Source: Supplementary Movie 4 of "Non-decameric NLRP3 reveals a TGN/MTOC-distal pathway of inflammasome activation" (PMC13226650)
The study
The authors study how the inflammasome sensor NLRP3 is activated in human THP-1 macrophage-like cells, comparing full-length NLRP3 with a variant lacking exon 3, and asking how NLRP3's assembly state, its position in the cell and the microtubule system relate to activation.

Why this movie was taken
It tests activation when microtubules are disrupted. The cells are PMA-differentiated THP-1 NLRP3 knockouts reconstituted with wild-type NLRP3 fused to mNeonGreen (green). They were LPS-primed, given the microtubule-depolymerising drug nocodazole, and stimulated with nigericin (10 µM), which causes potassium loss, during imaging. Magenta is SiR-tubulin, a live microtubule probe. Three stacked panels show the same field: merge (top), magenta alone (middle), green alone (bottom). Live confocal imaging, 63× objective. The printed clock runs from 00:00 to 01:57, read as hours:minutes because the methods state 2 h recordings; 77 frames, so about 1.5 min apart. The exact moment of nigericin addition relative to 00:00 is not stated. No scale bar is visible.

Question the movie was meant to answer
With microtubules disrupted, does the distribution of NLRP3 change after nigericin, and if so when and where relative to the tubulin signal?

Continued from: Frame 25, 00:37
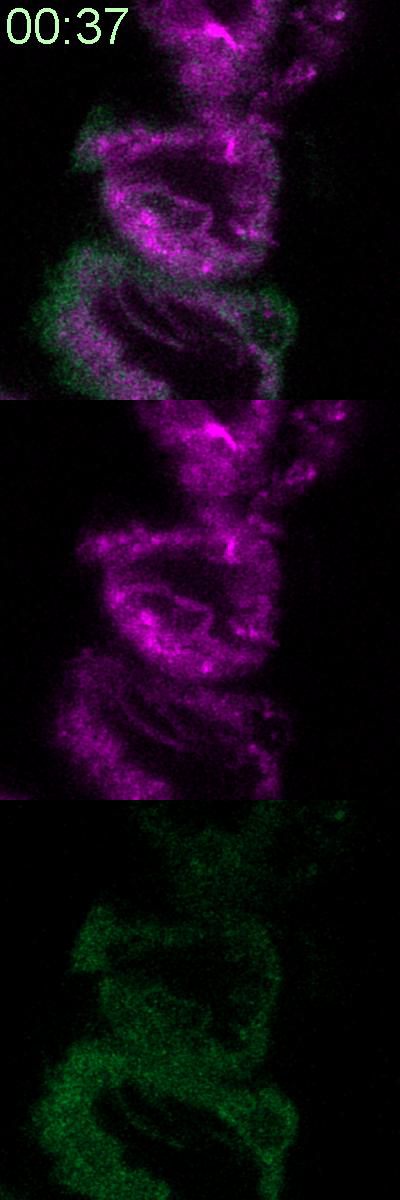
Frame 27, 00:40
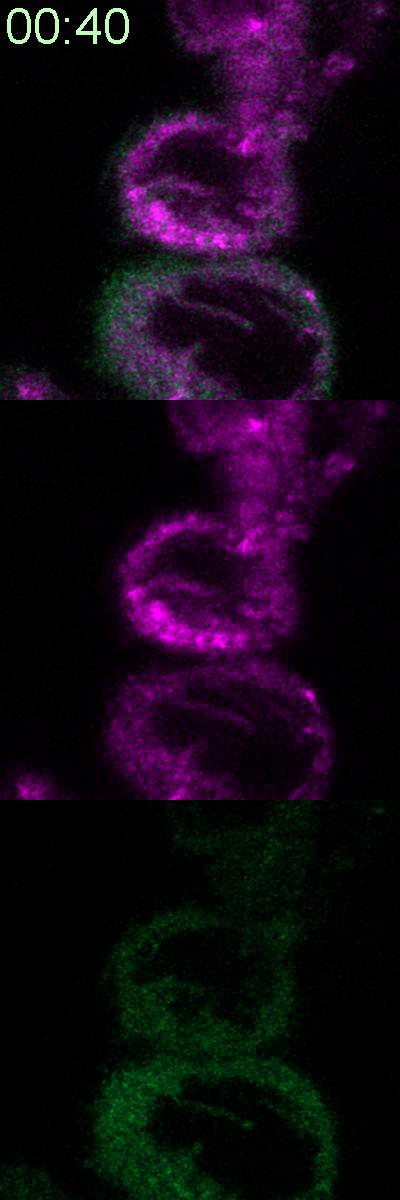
NLRP3 remains dispersed through the cytoplasm, with no lasting speck. At 00:38 the NLRP3-rich cell shows a small NLRP3 punctum touching a tubulin punctum, where its dark compartment meets a side lobe; the two are adjacent rather than coincident. By 00:40 tubulin puncta lie along that edge with at most a slight NLRP3 gain. This repeats the brief contact of 00:34, so NLRP3 may be visiting a centrosome, but nothing yet stays there.

Both central cells now look rounder. The tubulin-rich cell's corner lobe is gone by 00:38, and its neighbour's side lobe is no longer distinct at 00:40, as expected if ruffles or blebs retract, though resectioning could also remove them. NLRP3 still fills a tubulin-poor outer rim on one side of the NLRP3-rich cell, probably peripheral cytoplasm, showing that its spread does not require local polymer. The strand in this cell's dark compartment carries both signals and ends blindly, favouring an infolded edge.

The uppermost cell's tubulin wedge shrinks to a small focus, and the tubulin-rich cell's rod weakens, perhaps through depolymerisation or a shifted section. Neither structure gathers NLRP3.

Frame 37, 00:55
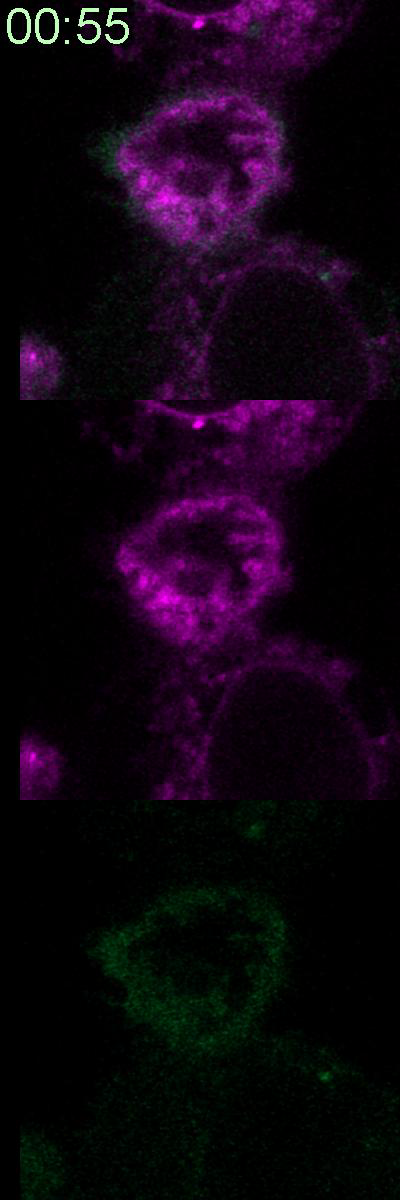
Two cells activate within the same frame interval despite disrupted microtubules. Between 00:44 and 00:46 the uppermost cell gains a compact, intense NLRP3 punctum, the best inflammasome-speck candidate so far. It appears near, but apart from, a bright forked tubulin structure. By 00:48 its nucleus has a smooth, round border with a small tubulin focus against it, and the punctum is still separate. The cell's diffuse NLRP3 drops at the same time, and the punctum dims after 00:49. Assembly here probably needs no delivery to a centrosome, though that focus is unconfirmed and entry from another plane is possible.

The NLRP3-rich cell behaves differently. At 00:46 a small NLRP3 punctum sits directly on a tubulin punctum in its thin cytoplasmic rim, near where tubulin puncta lay at 00:40–00:43. The tubulin there then fades while the NLRP3 punctum persists to 00:55, so a start at a centrosome remnant cannot be excluded. Its folded compartment is already largely round at 00:46, probably a nucleus rounding up. Diffuse NLRP3 falls by about half between 00:44 and 00:48 and by nearly 80% by 00:55. The punctum is too small to account obviously for this, so leakage during pyroptotic lysis is likely, though unproven without a membrane-integrity dye.

The tubulin-rich cell keeps its diffuse NLRP3 and infolded interior without a speck, arguing against bleaching or focus alone.

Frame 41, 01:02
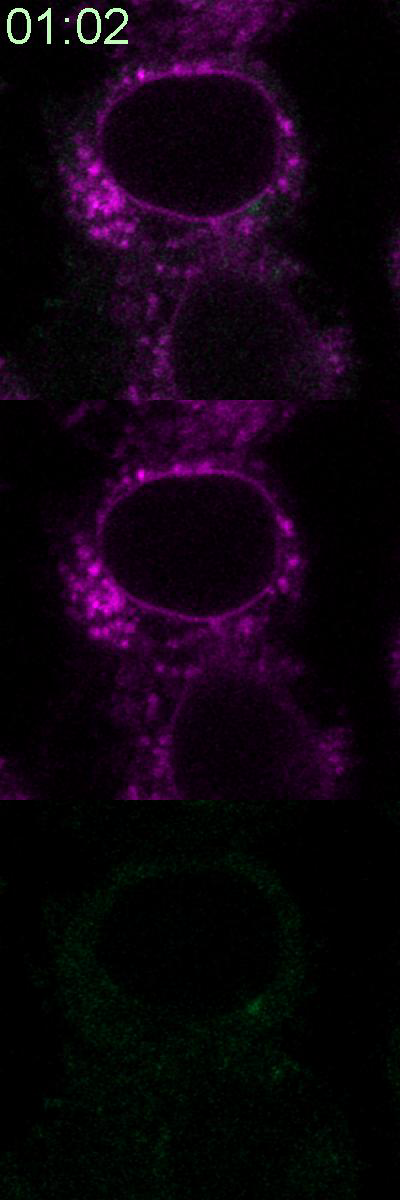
The tubulin-rich cell now activates: its NLRP3 assembles into a large, intense speck between 00:58 and 01:00, within one frame interval, while its diffuse pool begins to dim. This is the clearest inflammasome speck so far. It sits at the cell's edge facing the NLRP3-rich cell, with no matching tubulin focus, so assembly here probably does not need delivery to a centrosome, although entry from another focal plane is possible.

By 01:02 the infolded interior has opened into a smooth oval, probably a swollen nucleus. Tubulin is reduced to a thin nuclear rim and coarse granules, and about half of the diffuse NLRP3 signal is gone. Speck first, then nuclear rounding and signal loss, fits pyroptotic lysis. The intense speck is replaced by a weaker punctum near the nucleus, probably because the section shifted, though it could have been released.

The NLRP3-rich cell probably followed the same course earlier, so its small punctum may be the edge of a larger speck lying out of section.

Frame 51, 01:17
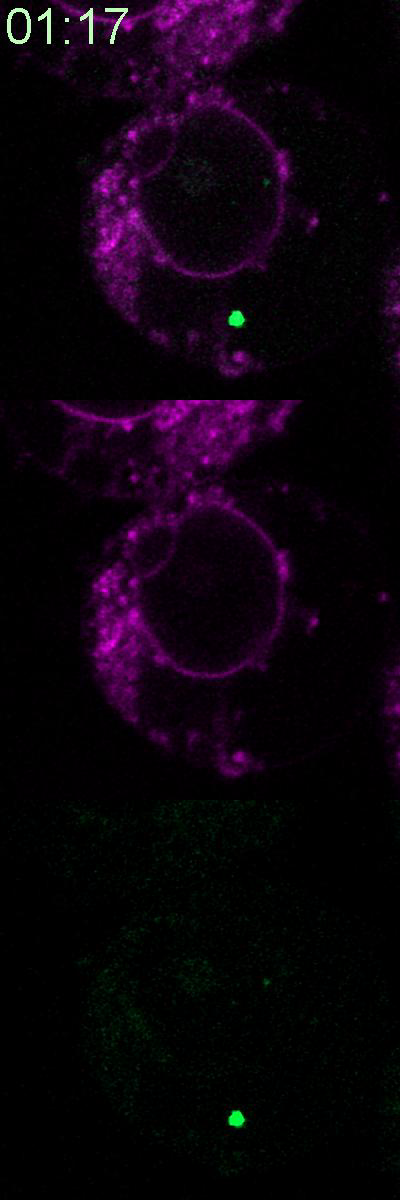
The tubulin-rich cell keeps its NLRP3 speck while its body balloons, as expected in pyroptosis. A faint, wide cell outline spreads away from the nucleus between 01:03 and 01:06, then hardly grows. The weak punctum beside the nucleus brightens through 01:05–01:06 into an intense, compact speck by 01:08. This is probably the 01:00 speck returning to the section, making my suggested release unlikely, though some further recruitment is possible.

The speck separates from the nuclear rim in one main step between 01:11 and 01:12 and edges further out to 01:17. Because ballooning had already levelled off, swelling alone explains this poorly; drift in emptied cytoplasm or rearrangement as the neighbouring cell moves away is likelier. From 01:15 a faint tubulin-bearing strand links the nuclear region to peripheral granules beside the speck, either residual polymer or stretched cytoplasm.

The oval nucleus becomes nearly circular by 01:06, and weak signal in the NLRP3 channel, including a central patch, appears inside it from 01:05. Nuclear exclusion may be failing, though the signal is very low. Further loss of diffuse NLRP3 fits incorporation into the speck plus leakage, but membrane rupture is not measured.

The NLRP3-rich cell shows a bright NLRP3 focus overlapping tubulin at 01:05–01:06 before leaving the field, apart from its earlier punctum. This could be a centrosome association or collapsed cytoplasm.

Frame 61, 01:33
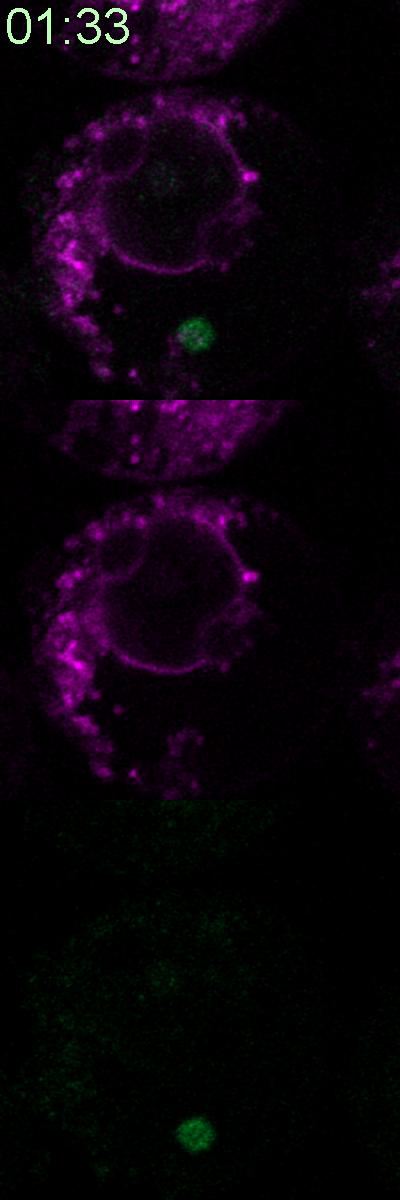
The pyroptotic-looking cell keeps one dominant NLRP3 assembly, so the speck outlasts the loss of most diffuse sensor. It looks larger from 01:20, and from 01:26 it becomes broader, dimmer and grainy, reaching about twice its 01:17 width by 01:33. The change is not steady: at 01:27 and 01:31 it is brighter and narrower again, then dimmer and wider. This alternation fits a compact body moving in and out of the focal plane better than progressive loosening, though some loss of NLRP3 is possible. No replacement diffuse pool appears.

The thin tubulin-bearing strand beside the speck, between the nuclear region and peripheral granules, is clearest at 01:19–01:22, then disappears. It could be residual polymer or stretched cytoplasm, and the speck does not visibly travel along it. Partial tubulin overlap at 01:33 may only be a nearby granule.

The main nuclear compartment stays rounded but gets smaller, with a faint internal patch, possibly a nucleolus, while a tubulin-edged pocket emerges on its lower side, either a nuclear bulge or newly sectioned cytoplasm. Tubulin on the opposite side becomes coarser, and the upper neighbour now presents a smooth, separate edge, perhaps rounding away.

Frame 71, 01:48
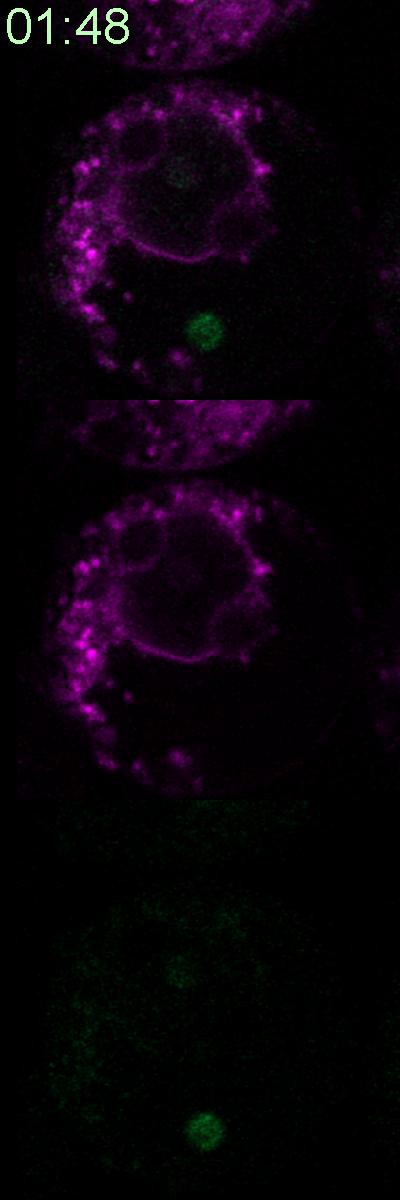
The pyroptotic-looking cell has settled into a stable end state, with one NLRP3 speck held in otherwise emptied cytoplasm. The speck stays about the same size and distance from the nucleus as the whole cell shifts. Its signal nearly halves at 01:37 and recovers by 01:40, which again points to focus and not loosening as the source of its graininess. The tubulin clump beside it changes shape, partly overlaps it at 01:39 and stands clear of it by 01:48, supporting a nearby granule rather than a centrosome attachment.

The coarse tubulin granules largely keep their arrangement, as expected in a cell with no active transport, and no microtubule array reforms. Two rounded, thin-rimmed compartments persist against the nucleus on opposite sides. Their persistence argues against a passing section effect and favours vacuoles or nuclear lobes. A faint patch in the NLRP3 channel inside the nucleus, possibly a nucleolus, may be residual NLRP3 or autofluorescence.

The upper neighbour retains dense tubulin and shows no speck in its visible part.

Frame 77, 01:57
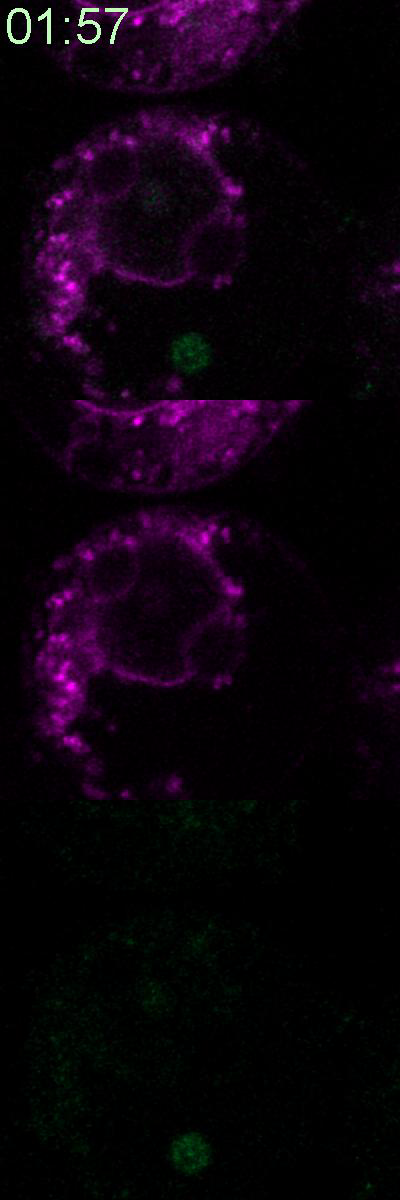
The pyroptotic-looking cell remains in its end state: its single NLRP3 speck neither breaks up nor moves toward the nucleus, keeping nearly the same spacing as the whole cell shifts. Its signal drifts down slightly while its width barely changes, so slow loss of NLRP3, bleaching or focus are all possible. The speck still looks mottled, with rings and darker spots inside. A compact body viewed above or below its best plane would give this pattern, so the texture is not evidence of a porous or unevenly packed assembly.

Tubulin stays in coarse granules and on the nuclear rim, without a rebuilt array, and the nearby clump remains separate from the speck. The two rounded compartments also persist. More of the upper neighbour enters view, showing dense tubulin around small dark compartments, probably vacuoles, and no visible speck.

Overall, disrupted microtubules did not prevent NLRP3 assembling, and in two cells the speck stood away from any evident tubulin focus. In the NLRP3-rich cell NLRP3 met tubulin puncta more than once. With early resistant bundles and no centrosome marker, complete independence from microtubules or the centrosome is not proven.

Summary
NLRP3 senses the potassium loss caused by nigericin and assembles into a speck that drives caspase-1 activation and pyroptosis (known from other work). Here nocodazole left tubulin mostly hazy, although thick bundles, probably drug-resistant microtubules, persisted in some cells. Until about 00:44 NLRP3 stayed largely diffuse, with small clusters that came and went, partly through changes of optical section.

Between 00:44 and 00:46 the uppermost cell gained a compact NLRP3 punctum, and its nucleus was smooth and round by 00:48. Over the same interval the NLRP3-rich cell's folded interior rounded up, probably a swollen nucleus, and its diffuse sensor fell by about half by 00:48 and nearly 80% by 00:55. The tubulin-rich cell followed: a large NLRP3 speck appeared between 00:58 and 01:00, and by 01:02 its nucleus had rounded and about half its diffuse NLRP3 was gone. Its body ballooned between 01:03 and 01:06. This sequence fits pyroptosis, but membrane rupture was not measured. The speck then persisted in nearly empty cytoplasm to 01:57, without a rebuilt microtubule array.

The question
Partly answered. NLRP3 does redistribute with microtubules disrupted, most clearly in the tubulin-rich cell, where the speck appeared at 01:00 at the cell edge without a matching tubulin focus and later stayed away from the nucleus. The uppermost cell's punctum, from 00:46, also lay apart from its tubulin structures. The NLRP3-rich cell is less clear: NLRP3 coincided with tubulin puncta at 00:34 and 00:46, and a brighter focus overlapped tubulin at 01:05–01:06. The blunt end of the tubulin-rich cell's resistant bundle also carried a modest NLRP3 excess, up to 1.8 times its cytoplasm, around 00:18–00:29. In the companion movies without nocodazole, NLRP3 starts about two and a half times enriched at a bright tubulin hub. In one it forms a speck there; in another a speck forms away from it, so a speck off the hub does not by itself require nocodazole. Resistant bundles, shifting focus, unknown nigericin timing and no centrosome marker prevent a claim of full microtubule independence. Earlier work describes microtubule-dependent NLRP3 delivery to the MTOC (PMC5493753).

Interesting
First, activation was staggered, but not by sensor level alone. The uppermost cell, poor in diffuse NLRP3, responded in the same interval as the NLRP3-rich cell, about 14 minutes before the tubulin-rich cell. Potassium loss, priming or resistant polymer may set the delay. Confidence is low, from three cells. Tracking many cells for NLRP3 level, polymer content and potassium would separate these.

Second, infolded, probably nuclear compartments opened into smooth ovals around the time diffuse NLRP3 was lost; in the tubulin-rich cell this followed the speck. Nuclear rounding and cell swelling also accompany the speck in a companion movie without nocodazole, so the drug is not needed for it. Osmotic swelling through gasdermin D pores could unfold the nucleus. I am fairly confident of the shape change, less of its cause. A DNA or lamin marker with a membrane-integrity dye, in gasdermin D-deficient cells, would test this.

Third, the tubulin-rich cell's speck moved away from the nucleus mainly at 01:11–01:12, after ballooning had levelled off. It may drift passively in emptied cytoplasm and not be carried by swelling or by microtubules. Confidence is moderate for the timing and low for the cause. Tracking specks in three dimensions with outline and centrosome markers would test this. Its later mottled look probably reflects focus, since it alternated between narrow and bright, and wide and dim.

